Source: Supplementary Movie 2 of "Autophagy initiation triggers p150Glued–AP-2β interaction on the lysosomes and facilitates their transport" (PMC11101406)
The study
The authors ask whether the kinase complex mTORC1 affects the association between the endocytic adaptor AP-2 (subunit AP-2β) and dynactin (subunit p150Glued), a partner of the microtubule motor dynein. They work in cultured neurons and non-neuronal cell lines.

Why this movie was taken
It belongs to a set of live recordings of axons of cultured primary hippocampal neurons, transfected on day 5 in vitro and imaged two days later by spinning disc confocal microscopy at 37 °C. The neurons express p150Glued-tdTomato (presumably shown red) and AP-2β-GFP (presumably green); overlap would look yellow. Neurons had 2 h of either 0.1% DMSO (control) or 100 nM rapamycin, an mTORC1 inhibitor. The file does not say which; from file order it is probably the DMSO control, but this is unsure. Single panel, a strip along one axon. The methods give one frame per second for 3 min, but the file has 238 frames, so the exact timing is uncertain. No clock or scale bar is visible.

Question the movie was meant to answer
Where along the axon are the two proteins found, do they occur together, and do the labelled objects move?

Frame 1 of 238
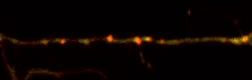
This axon is a long supply line in which microtubules carry cargo both ways. Dynein pulls cargo toward the cell body, and dynactin, through its p150Glued subunit, helps dynein bind cargo and keep moving; p150Glued also binds growing microtubule plus ends. AP-2 classically gathers cargo and clathrin at the plasma membrane, but in other neurons it travels on autophagosomes, with AP-2β binding p150Glued [PMC5385568]. The experiment probes whether mTORC1, which restrains autophagy when active, affects AP-2's association with dynactin. A full-field companion recording of this same axon is labelled DMSO, so mTORC1 is uninhibited. It also shows the cell body lying beyond one end of this strip and an axonal branch point at the other, distal end.

At the outset, both proteins occupy the axon in two pools: a fainter, mixed signal along the shaft, probably soluble or in unresolved small structures, and several bright, unevenly spaced accumulations: at the distal branch point, at the base of a thin side process, at mid-axon and nearer the cell body. Some are dominated by p150Glued, others carry more AP-2β. The cluster at the side-process base holds a p150Glued-rich part beside a more mixed part, either one organelle with uneven coats or two neighbours. Overlap at this resolution shows proximity, not binding, and overexpression may enlarge clusters. A single frame cannot tell moving carriers from stationary sites or swellings of the axon.

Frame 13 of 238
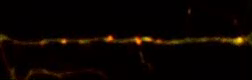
The axon holds most of its large accumulations in place while one shifts along the shaft. At the distal branch point, a p150Glued-rich body moves a short way toward the cell body to a neighbouring AP-2β-rich patch, fastest in the first few frames and then nearly stalling as the two merge into one compact spot. Its signal shifts from p150Glued-dominated to nearly balanced, so AP-2β now overlaps it more strongly. The simplest reading is that two structures came together; recruitment of AP-2β onto the body is possible, and separation below the resolution limit remains. Because the move is toward the cell body, a short dynein-driven run followed by tethering would fit, though no motor is labelled.

The p150Glued-rich clusters at mid-axon and at the base of the side process barely move, suggesting anchored or paused material, or local swellings. The smaller p150Glued spot beside the latter only inches toward it.

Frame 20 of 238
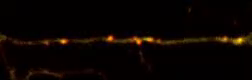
The axon is now moving a small carrier toward the cell body. Between mid-axon and the soma-side cluster, a p150Glued-rich spot emerges from a mixed patch, with AP-2β signal trailing it, runs retrogradely along the shaft like the earlier mobile body, and joins the stationary soma-side cluster. By frame 20 they form one brighter spot with p150Glued and AP-2β, consistent with docking at a holding site; fusion is unproven. The trailing AP-2β could be left behind, or reflect a delay between recording channels.

On the cluster's soma side, a fainter mixed spot makes a late, short shift toward it, away from the cell body. Axonal microtubules mostly share one polarity, so if both shifts are motor-driven, dynein probably drives the first and a kinesin the second; dynactin is known to travel anterogradely as well [PMC10896695].

At the distal branch point, a p150Glued-containing body stretches out of the AP-2β-rich spot and settles just ahead of it as a p150Glued-rich focus. The earlier merger may therefore have been only temporary overlap.

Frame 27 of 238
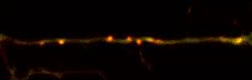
The axon releases a p150Glued-rich carrier from the crowded base of the side process, toward the cell body. It pulls clear of the brighter spot there, moving quickest at first and then creeping, while its neighbour and the mid-axon cluster stay put, so whole-axon drift cannot explain the separation. The crowd therefore contains more than one object, either neighbours parting or one structure dividing. The AP-2β-rich patch does not follow, though the departing spot still carries some mixed signal.

Nearer the cell body, the cluster I called a stationary holding site also creeps retrogradely, as one compact p150Glued and AP-2β spot. The fainter spot ahead of it reverses its earlier anterograde shift and moves away faster. Such reversals are known for cargoes carrying opposing motors, so bound dynactin need not mean continuous dynein-driven travel. The slow creeping could be brief pulls against a tether.

Beside the AP-2β-rich branch-point spot, which stays in place, the p150Glued focus becomes fainter and more spread out; dispersal or defocus could explain this.

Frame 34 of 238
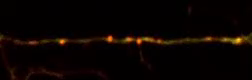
The axon now sends a carrier away from the distal branch point. A p150Glued-containing spot leaves a mixed patch beside the AP-2β-rich branch-point spot and travels toward the cell body, advancing in almost every frame and fastest in the last few, while the patch and branch-point spot stay behind. The p150Glued focus I described as dispersing was therefore more likely starting to move. The carrier first shows both proteins, then mainly p150Glued, then some overlap again, so flicker or channel delay is as plausible as AP-2β loss and regain.

Ahead of the soma-side cluster, the fainter mixed spot continues retrogradely, then slows and stretches out, perhaps a pausing, elongated carrier or several objects. The cluster behind it stops creeping, and the carrier released near the side process stalls. Most clear runs so far head toward the cell body, as expected if dynein dominates, although no motor is labelled.

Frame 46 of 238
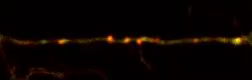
The axon keeps the carrier from the branch point moving toward the cell body without a long stop: it slows briefly, runs faster through the middle of the interval, then slows again. The AP-2β-rich branch-point spot and the patch beside it mostly stay behind. Such uneven progress would suit motors working against tethers, crowding or opposing motors. The carrier's balance of p150Glued and AP-2β only fluctuates slightly, so it gives no evidence of AP-2β binding and release.

Ahead of the soma-side cluster, the elongated spot creeps on retrogradely and condenses into a p150Glued-rich spot that nearly halts; its softer look in the last frame alone is not a loss. The soma-side cluster does not advance. Between them, on shaft the spot has already crossed, a faint AP-2β-rich patch remains through the interval, so some AP-2β occupies sites with little labelled dynactin and did not travel with this carrier. The carrier released near the side process creeps only slightly, while the main mid-axon cluster remains fixed.

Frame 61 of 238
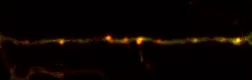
The axon delivers another carrier to the base of the side process. A compact spot with both proteins emerges from the elongated material on the distal side of the base. It crosses the gap toward the cell body, quickest in mid-interval, then slows against the stationary cluster until the two nearly merge. A p150Glued-rich part stays behind, while the AP-2β-rich patch that lay beside the base is no longer separate. Arrival where another carrier left earlier suggests a crowded stopping site, perhaps a microtubule junction at the side process, though fusion is unproven. Both signals rise at the merged spot over the last few frames, as expected if the carrier brings both proteins. It also looks relatively richer in AP-2β, but its p150Glued signal is near the display maximum, so AP-2β recruitment cannot be claimed.

The spot between here and the branch point hardly advances and shows more balanced overlap, while the main mid-axon cluster takes a slight step toward the cell body. The soma-side cluster stays put, so drift of the whole axon is unlikely. The AP-2β-rich shaft patch ahead of it also persists.

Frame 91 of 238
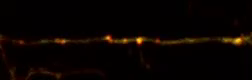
The axon now mostly holds its cargo, with local back-and-forth movement rather than long runs. Between the branch point and the side process, one mixed spot can be followed continuously: it drifts away from the cell body, steps quickly toward it, returns, and is faint and spread out on the mid-axon side by frame 91. It probably has opposing motors engaged in turn, with dynactin present in both directions, so p150Glued signal alone does not tell direction.

The soma-side cluster gradually lengthens toward the cell body and ends as two neighbouring p150Glued-containing spots, so the earlier docking probably left separable objects rather than one fused organelle. Beyond it, a p150Glued-rich spot barely moves for most of the interval, with a small reversal, then sets off toward the cell body at the end.

The clusters at mid-axon and at the side-process base, including the recent arrival, stay put, supporting long-lived holding sites. The base keeps the higher p150Glued and AP-2β signal it gained on arrival. The mid-axon cluster does not return to its earlier place, so its slight step was real.

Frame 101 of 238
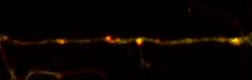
The axon restarts a paused carrier. The mixed spot between the side process and mid-axon, the one that left the side-process base and stalled, barely moves at first, then makes a short run toward the mid-axon cluster and slows before reaching it. As it leaves, it becomes p150Glued-rich, while AP-2β-rich signal stays on the shaft behind it. The carrier may be pulling away from a local AP-2β pool, so their overlap there need not have meant shared cargo; AP-2β loss or channel delay could look similar. The flanking clusters stay put, so this is local transport, probably a motor overcoming a tether.

Nearer the cell body, the p150Glued-rich spot runs on retrogradely, with one brief pause, almost to where another neurite crosses the axon. The soma-side cluster behind it becomes a single compact spot again at its distal position. Its leading part either fell back or faded, so the separation I described was temporary or incomplete.

At the distal branch point, the bright AP-2β-rich spot begins to shift slowly toward the cell body in the last few frames.

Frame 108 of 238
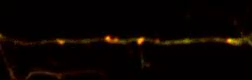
The axon now mobilises the bright accumulation beside the distal branch point that had long seemed anchored. A compact spot containing both p150Glued and AP-2β separates toward the cell body, leaving a dimmer AP-2β-rich patch behind. It shifts slowly at first, makes one quick step, nearly halts, then edges forward again, as if a motor, probably dynein, were pulling against a tether. I had treated this branch-point spot as one stationary site, but it evidently held at least two separable parts.

Both proteins stay strongly overlapped through the step, which fits travel on one carrier better than the earlier runs did, though it does not show binding. The p150Glued-rich leading edge in the last frame could reflect motor-side dynactin or channel delay during movement.

The p150Glued-rich spot nearest the cell body reaches the edge of this strip and leaves it; in the full-field companion recording it arrives at the neurite crossing there, still on the axon leading to the cell body. The carrier that restarted near mid-axon only inches closer to its cluster, and the other holding sites stay put.

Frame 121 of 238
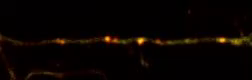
The axon carries the branch-point carrier a little farther toward the cell body, in start-stop fashion. It moves fastest at first, halts with a slight backward shift in mid-interval, then advances again more slowly, widening the gap from the AP-2β-rich patch behind it. A brief reversal would fit opposing motors or elastic recoil of a tether, though it is small enough to be jitter.

Both proteins stay together on this spot through run, pause and restart, which strengthens the case that they share one carrier, though not that they bind each other. The p150Glued-rich leading edge I noted does not last: p150Glued later lies toward the rear and the front becomes AP-2β-rich. That argues against a fixed motor-side placement; channel delay, rotation or AP-2β already on the shaft ahead could explain it.

The mid-axon and side-process clusters hold their places. The soma-side cluster and the small spot on the distal side of the side process look stretched at the end, too briefly to call separation.

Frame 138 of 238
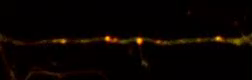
The axon keeps edging the branch-point carrier toward the cell body. It advances steadily at first, then slows to a creep, without the earlier halt and backward shift. Such slow progress would suit a motor pulling against a tether or through a crowded shaft. AP-2β and p150Glued remain together throughout, extending the best evidence so far for shared transport. A p150Glued-rich rear edge remains behind the carrier, varying in strength.

Ahead of the carrier, a resident mixed spot brightens, stretches away from the cell body and separates: a p150Glued-rich spot steps distally and stops, while a more AP-2β-rich part falls back toward the cell body and drifts on. This suggests that the two proteins there were on separable objects. A faint streak from the carrier reaches the same place at about that time, so a fresh p150Glued arrival could contribute.

The soma-side cluster stays elongated and its overlap becomes more balanced over several frames. The mid-axon cluster shifts the same way at the same time, so focus or a change in the whole channel is likelier than local AP-2β gain. The mid-axon and side-process clusters hold their places, so the carrier's creep is not whole-axon drift.

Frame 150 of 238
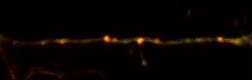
The axon reverses the branch-point carrier: it makes a short, quick step back toward the branch point early in the interval, then holds its new position. Because it stays there while the mid-axon and side-process clusters barely move, jitter is less likely, and the slight reversal I noted earlier gains credibility. A kinesin engaging against dynein, or recoil of a stretched tether, could pull it back. The carrier keeps both proteins, and changes in their ratio are too small to mean gain or loss.

Nearer the cell body, the soma-side cluster's elongated leading portion separates and advances retrogradely, leaving a compact cluster and a small mixed spot that stalls farther along. This again suggests separable cargoes. The cluster turns p150Glued-rich only in the last frames, so its balanced overlap did not last.

On the distal side of the side process, the stretched patch condenses into a p150Glued-rich spot that inches toward the side-process base and stops; remodelling or refocusing could look similar.

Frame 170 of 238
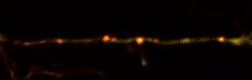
The axon sends two small carriers on toward the cell body while its larger accumulations stay nearly held. The mixed spot beyond the soma-side cluster pauses for most of the interval, then runs toward the neurite crossing, so its stall was temporary, consistent with release from a tether or motor re-engagement. The soma-side cluster itself edges slightly the same way.

Between the branch-point carrier and the side process, a faint mixed spot first wavers back and forth, then steps quickly toward mid-axon and nearly stops. It ends AP-2β-dominated for several frames. Late on, a p150Glued-rich spot briefly lies just ahead of it, so dynactin may have moved off while AP-2β stayed, but channel delay or a second carrier could look the same.

The branch-point carrier stays near its reversed position, inching slightly farther back. It keeps both proteins, with only small fluctuations in their ratio, so overlap persists while it is paused. The spot on the distal side of the side process stays in place.

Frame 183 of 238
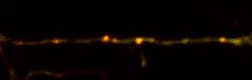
The axon restarts its soma-side cluster as a unit. The compact spot creeps toward the cell body, then moves faster late in the interval, keeping both p150Glued and AP-2β at much the same strength. The mid-axon and side-process clusters stay nearly fixed, so the axon is not simply drifting. This site, which until now made only small creeps, is therefore probably a paused or tethered cargo, not a permanent anchor or swelling, and its direction fits dynein. The small spot ahead of it finishes its run within the first few frames and stalls short of the neurite crossing.

On the distal side of the side process, the small spot inches toward the base and shifts from p150Glued-rich to more mixed. Its p150Glued signal does not clearly fall, so AP-2β gain, or arrival over AP-2β already on the shaft, is likelier than p150Glued loss.

The AP-2β-dominated spot nearer the branch point stays put, apart from late jitter, and a faint mixed streak appears ahead of it without a visible departure. The branch-point carrier stays paused with both proteins, so their overlap does not depend on movement.

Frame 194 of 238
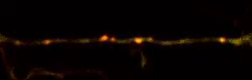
The axon keeps the soma-side cluster in transit toward the cell body, so the restart I described was the start of a sustained run. The cluster hesitates at first, moves quickest just afterward, almost stops for a moment, then continues. This stuttering progress would suit a motor working against tethers or crowding. It stays compact and keeps p150Glued and AP-2β throughout, making it a second good case, with the branch-point carrier, for shared transport. Some AP-2β-rich signal lies on the shaft behind it and fades, so it may belong to a local pool rather than the carrier. The spot ahead, short of the neurite crossing, only inches onward and looks more mixed late.

The mid-axon cluster edges slowly the same way and stretches slightly in the last frames, so it too may be loosely tethered cargo. The side-process cluster and branch-point carrier hold position, arguing against axon drift. The AP-2β-dominated spot between them takes a short step toward mid-axon early on, then holds its new place as a distinct spot, so an AP-2β-rich object can also move here.

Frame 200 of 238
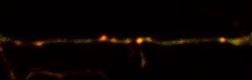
The axon releases another small carrier from the base of the side process while the soma-side cluster keeps travelling. A p150Glued-rich spot emerges on the soma side of the base cluster, then moves toward the cell body until a dim gap separates the two. The parent cluster stays put and ends compact, with both proteins. A similar departure occurred there much earlier, supporting a crowded stopping site that still exchanges cargo; the small spot could instead be dynactin gathering or coming into focus beside it.

The soma-side cluster moves fastest at first, nearly stalls, then picks up modestly, as before. It keeps both proteins while moving, so AP-2β is not being left behind; its slightly more balanced overlap is within frame-to-frame flicker. The small spot ahead barely moves, so the gap narrows.

The mid-axon cluster continues its slow creep toward the cell body without departing or sending off a part. The branch-point carrier remains paused with both proteins.

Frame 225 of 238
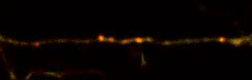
The axon stalls its soma-side cluster, which then dims in both proteins. It creeps onward only briefly, then holds with slight wavering. As it dims, a small p150Glued-rich strand leaves its soma side and draws out toward the mixed spot ahead, so part of the cargo has probably moved on. The remnant looks p150Glued-rich here, but the full-field recording shows no relative loss of AP-2β, so AP-2β dissociation cannot be claimed. The mixed spot ahead sets off toward the neurite crossing in the last few frames.

The carrier released at the side-process base moves a little farther, then stalls and blends into an elongated mixed patch, so p150Glued reaches a local AP-2β-containing site without proof of fusion. Farther distally, the AP-2β-rich spot I have been following makes a clear run toward the side process and stops short of it, carrying some p150Glued.

A p150Glued-rich spot appears at the front of the mid-axon cluster, which first shifts back slightly, then steps forward onto it and creeps on toward the cell body. The branch-point carrier stays paused with both proteins.

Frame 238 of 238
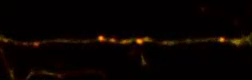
The axon ends the recording in a quiet phase: the mid-axon cluster, its small neighbour, the side-process cluster and the branch-point carrier all nearly hold position. Only the mixed spot nearest the cell body moves clearly, finishing its short run in the first few frames and then resting just short of the neurite crossing. Elsewhere motors may be disengaged, tethered or evenly opposed. The branch-point carrier keeps both proteins, with no clear change in their ratio.

Next to the side-process base, the elongated patch stretches, condenses and wavers. The carrier that entered it can no longer be picked out, which would suit spreading or close packing among local AP-2β; fusion remains unproven. The stalled soma-side cluster stays dim and p150Glued-rich, with faint p150Glued signal ahead of it but no traceable departure.

Over the whole movie, AP-2β and p150Glued often occupy the same long-lived sites, and some carriers move with both, mostly toward the cell body. Their ratio fluctuates, and shared position does not prove binding. This one control axon cannot show whether mTORC1 matters.

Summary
Axonal microtubules carry cargo in stop-start runs, and p150Glued, as part of dynactin, helps dynein carry cargo toward the cell body. A full-field recording of this same axon is labelled DMSO and shows the cell body beyond one end of the strip and an axonal branch point at the other. In this control axon, p150Glued and AP-2β share several long-lived accumulations and a fainter shaft pool. Small carriers dock at or leave these sites, mostly retrogradely: a p150Glued-rich spot joins the soma-side cluster by frame 20, another leaves the side-process base by frame 27, and a carrier with both proteins arrives there by frame 61, leaving the base lastingly brighter in both. A spot with both proteins starts away from the distal branch point at about frame 96, separates by 108, advances, steps back briefly (138–150) and pauses. The soma-side cluster restarts (170–183), runs on, then stalls and dims (200–225). The mid-axon cluster creeps toward the cell body, in a small step before frame 61 and most clearly between 183 and 225, while the side-process cluster holds its place. Frame times are uncertain.

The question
The movie answers this well for one axon. Both proteins lie along the whole visible axon, diffusely and in bright spots, and overlap at the side-process base, the soma-side cluster and the branch-point carrier (frames 46, 108, 183). Some labelled objects move: the branch-point carrier (96–138) and soma-side cluster (170–200) are the best cases of the two travelling together, both toward the cell body, which fits dynein. In other neurons, AP-2β binds p150Glued and AP-2 travels retrogradely on autophagosomes [PMC5385568]. Other spots are mainly p150Glued, AP-2β-rich signal often stays behind, and some spots reverse. Proximity at this resolution does not prove binding, small ratio changes are not reliable here, and one control axon cannot show an mTORC1 effect.

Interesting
1. The side-process base repeatedly stops and releases carriers (frames 20–27, 52–61, 194–206). It may be a microtubule junction or presynaptic site. I am moderately sure of the exchange, not its cause; microtubule and synaptic markers, with photoactivated cargo, would test it.

2. The mid-axon cluster creeps while the side-process cluster stays put, so an apparently anchored accumulation can be slowly mobile. It may be a tethered organelle pulled intermittently by dynein. The displacement is clear, but local axon deformation remains possible; a membrane marker and acute dynein inhibition would test this.

3. The soma-side cluster dims after it stalls, as a small p150Glued-rich strand leaves its soma side (208–214). It looks stripped of AP-2β in this strip, but the full-field recording shows both proteins falling without relative AP-2β loss. The cluster may be shedding part of its cargo. Confidence is low, since defocus could contribute and much of the change falls in one frame where the video coding refreshes; simultaneous two-channel imaging of raw data with an LC3 marker would test it and whether the cargo is an autophagosome.

